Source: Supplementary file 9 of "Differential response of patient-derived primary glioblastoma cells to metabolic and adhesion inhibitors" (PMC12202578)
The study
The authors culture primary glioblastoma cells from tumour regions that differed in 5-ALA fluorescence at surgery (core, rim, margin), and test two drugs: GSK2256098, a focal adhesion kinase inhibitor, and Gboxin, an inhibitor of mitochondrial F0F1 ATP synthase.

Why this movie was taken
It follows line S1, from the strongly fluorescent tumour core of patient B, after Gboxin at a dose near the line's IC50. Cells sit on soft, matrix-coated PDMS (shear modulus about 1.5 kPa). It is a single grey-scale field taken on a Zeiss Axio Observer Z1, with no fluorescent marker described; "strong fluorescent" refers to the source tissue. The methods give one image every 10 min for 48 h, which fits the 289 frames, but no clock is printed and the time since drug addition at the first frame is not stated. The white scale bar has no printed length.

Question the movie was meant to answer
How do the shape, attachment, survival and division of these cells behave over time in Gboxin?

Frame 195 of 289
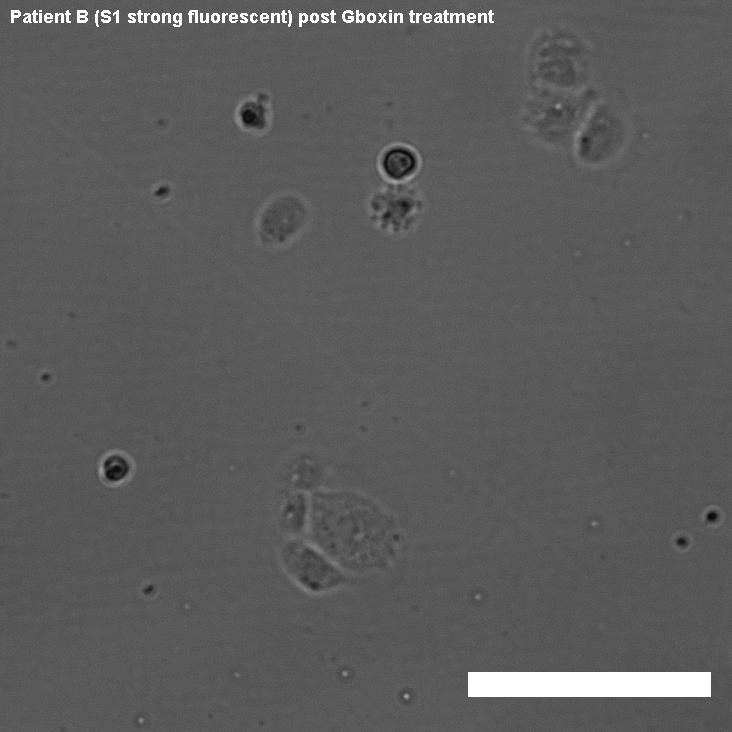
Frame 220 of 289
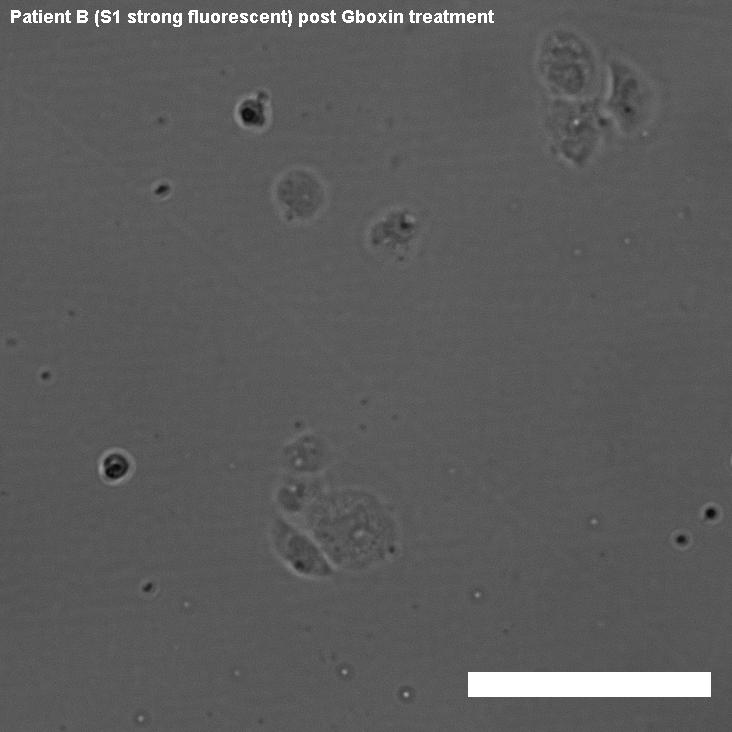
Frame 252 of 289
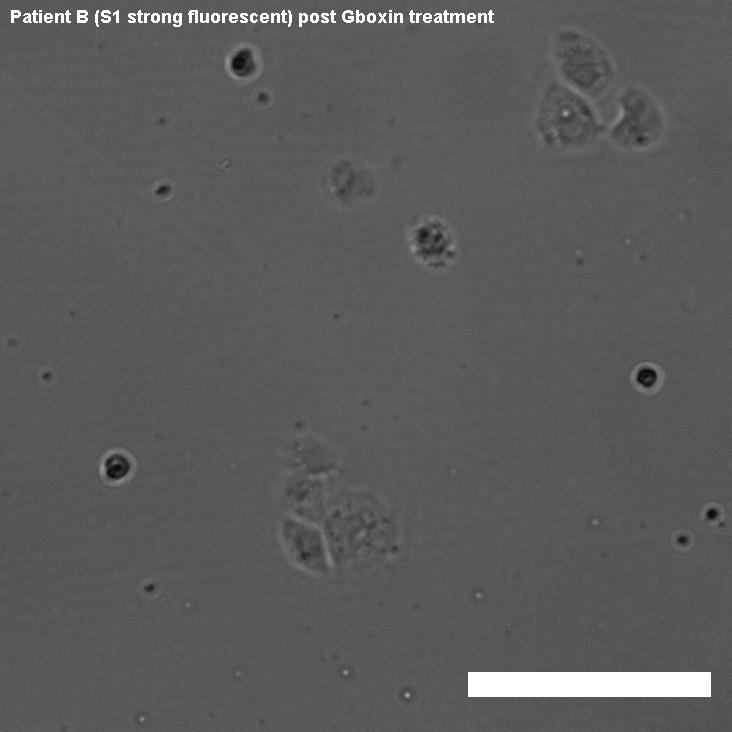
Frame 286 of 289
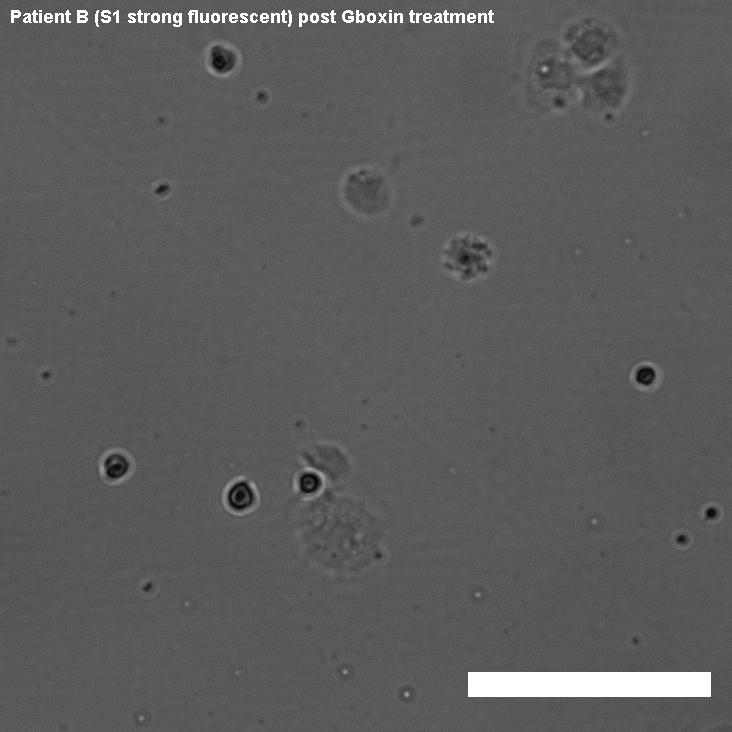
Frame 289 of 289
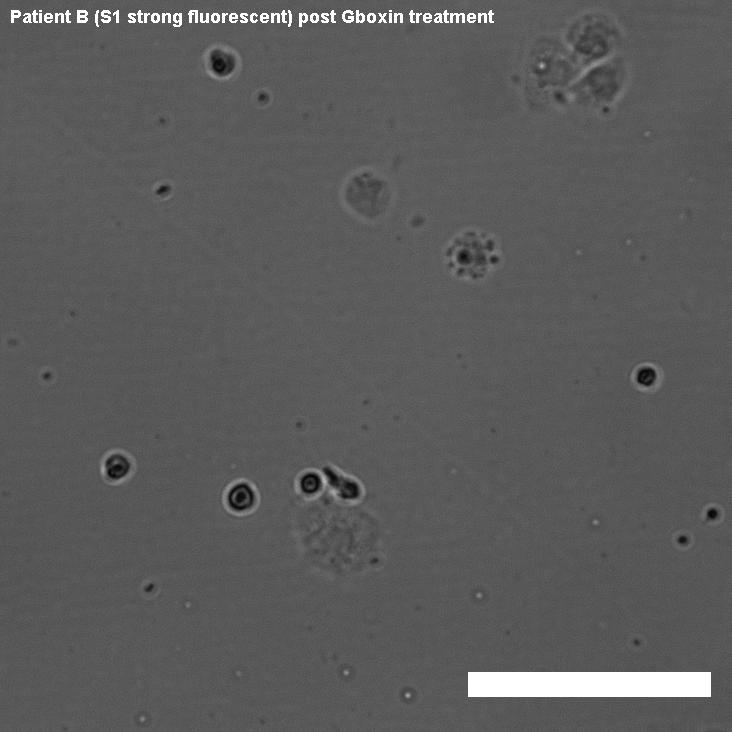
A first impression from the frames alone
One cell alternates for about 16 h between vigorous blebbing and a flat, calm state. Seen: the cell is a ring of dark bleb-like lobes at frames 195, 206, 223, 252-256 and 286-289. Between these it is smoother or flat, with a dark core in a faint skirt (198, 214, 231, 264-280). The notes count at least six bouts, about 2 to 4.5 h apart. Established: apoptotic blebbing usually runs one way, whereas blebbing of live cells is driven by reversible cortical contraction. Inference: a slow relaxation cycle may link grip, cortical tension and energy supply. The cell loses its hold and contracts, then recovers and respreads. Slow calcium, volume or ATP fluctuations under partial ATP-synthase block could set the pace. Repeated aborted death (anastasis-like) is another reading. I know of no description of this under Gboxin, but I cannot search.

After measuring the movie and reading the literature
Dying-looking cell repeatedly blebs, then calms down
In one film of brain-tumour cells kept in a drug that blocks mitochondrial ATP production, one of nine attached cells broke into about an hour of vigorous surface bubbling six times in 16 hours and returned to a calm state after five of them.

What could not be tested comes first. No death dye, myosin inhibitor, energy reporter or vehicle film of equal length exists here, so cause and mechanism are open. The one measure that might have shown contraction, textured area, came out larger during bouts rather than smaller.

What is seen is narrower and firm. A cell that blebs all over under a toxic drug is normally scored as dying. In this Gboxin-treated S1 film, 1 of 9 attached cells enters a multi-lobed state six times between frame 192 and the end, and returns to a smoother or flat state after five of them. Completed bouts last 50-80 minutes and start 2 to 4.3 hours apart. From the second bout on, a tracked texture measure separates two levels with switches in one or two frames. The first bout is scored by eye, because a bright neighbour raises the reading at 198-200. Recurrence is irregular (CV 0.27, weak autocorrelation), so it is not a clock.

The change is not a camera effect. Other particles do not follow the cell, background is steady and no frames repeat. The cell to the left has its own bout at about 236-240 and recovers, with a weaker dark-pixel signal. A third cell, in the lower cluster, is lobed at 270-274 and then becomes a bright round body. Similar appearance, different outcomes.

In untreated S1 and W films, the strong lobes that I inspected belonged to mitosis and cytokinesis. Those films are short, were sampled rather than read throughout, and end before the frame at which bouts began here. Drug dependence is therefore not shown. Gboxin-treated N1 and N2 cells round and respread, but untreated N1 also contains round cells, so I do not count this as a repeat.

The best account is recurrent non-apoptotic blebbing of a living, weakly gripping cell, perhaps through a feedback between adhesion and cortical tension like that known for partial detachment. Repeated aborted apoptosis is the main rival, and a possible shed fragment beside the cell from about frame 258 favours it.

The source paper reports only loss of shape, detachment and division counts; its Gboxin snapshot figure was not supplied. The nearest opened paper shows reversible blebbing of glioma cells lasting minutes after a ligand. What is left as new is the recurrence of hour-long bouts in one cell, not found in ten title-and-abstract searches.

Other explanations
1. Repeated sublethal apoptotic signalling with recovery (anastasis-like), about 25%. For: drug near IC50; a lower-cluster cell is lobed at 270-274 and then rounds up brightly; a possible shed body beside the main cell from about 258. Against: five recoveries with no washout recorded. Needs a caspase dye; not excluded.
2. Slow terminal death with fluctuating form, about 10%. For: last bout is open at the end. Against: dark-pixel level returns to a low value after each bout from the second on.
3. Ordinary S1 behaviour independent of drug: a statement about cause, not exclusive with the above, about 40%. Against: not noticed in untreated S1, where the inspected strong lobes were mitoses. Limit: control has 134 frames, while the bouts start only at frame 192.
4. Aborted mitosis: under 3%; no bright round phase and six starts in 16 h.
5. Focus, illumination or splicing artefact: under 2%.
6. Moving vesicles or ruffles rather than blebs: about 10% for the nature of the lobes; not resolved at 10 min per frame. The larger textured area in bouts is compatible with it.

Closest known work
Nearest opened: PMC3179504: U373MG glioma cells bleb reversibly through Rho/ROCK after substance P. Same: reversible blebbing of live glioma cells. Differs: one ligand-triggered episode lasting minutes. Left as new: unprompted, roughly hour-long bouts recurring in the same cell.
PMC6414319 (opened): dynamic blebbing of human ES cells ends when they attach and spread. Differs: after plating, no return of blebbing in the passages read.
PMC10165398 (opened): partial loss of adhesion triggers actomyosin remodelling and rounding; cells can respread. Differs: Accutase-induced, chosen to avoid blebbing.
PMC13066480 (opened with word search): S-Gboxin in glioblastoma; no match for bleb, morpholog, time-lapse, live-cell or round.
PMC5310529, PMC5655817, PMC6170572 (abstracts only): anastasis; recovery from apoptosis, no repeated bouts in the abstracts seen.
PMC11378911 (abstract only): excitable Rho dynamics in retraction.

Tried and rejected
A field-wide lobe-count detector was not selective: it also fires on granular cells, bright round cells and mitoses, and a check stopped before N1/N2, so it is not used as a negative. In untreated S1 and W its inspected hits were mitoses and one steady round-rimmed cell. The 'top cell' and untreated right-lower traces in a check jumped between cells or to a dividing cell and were discarded. Strict periodicity was tested and rejected (weak autocorrelation). Area was tested as a sign of contraction and came out the opposite way. Rounding and respreading in Gboxin N1 and N2 was considered as a repeat and not counted, because untreated N1 also has round and elongated cells in sampled frames.

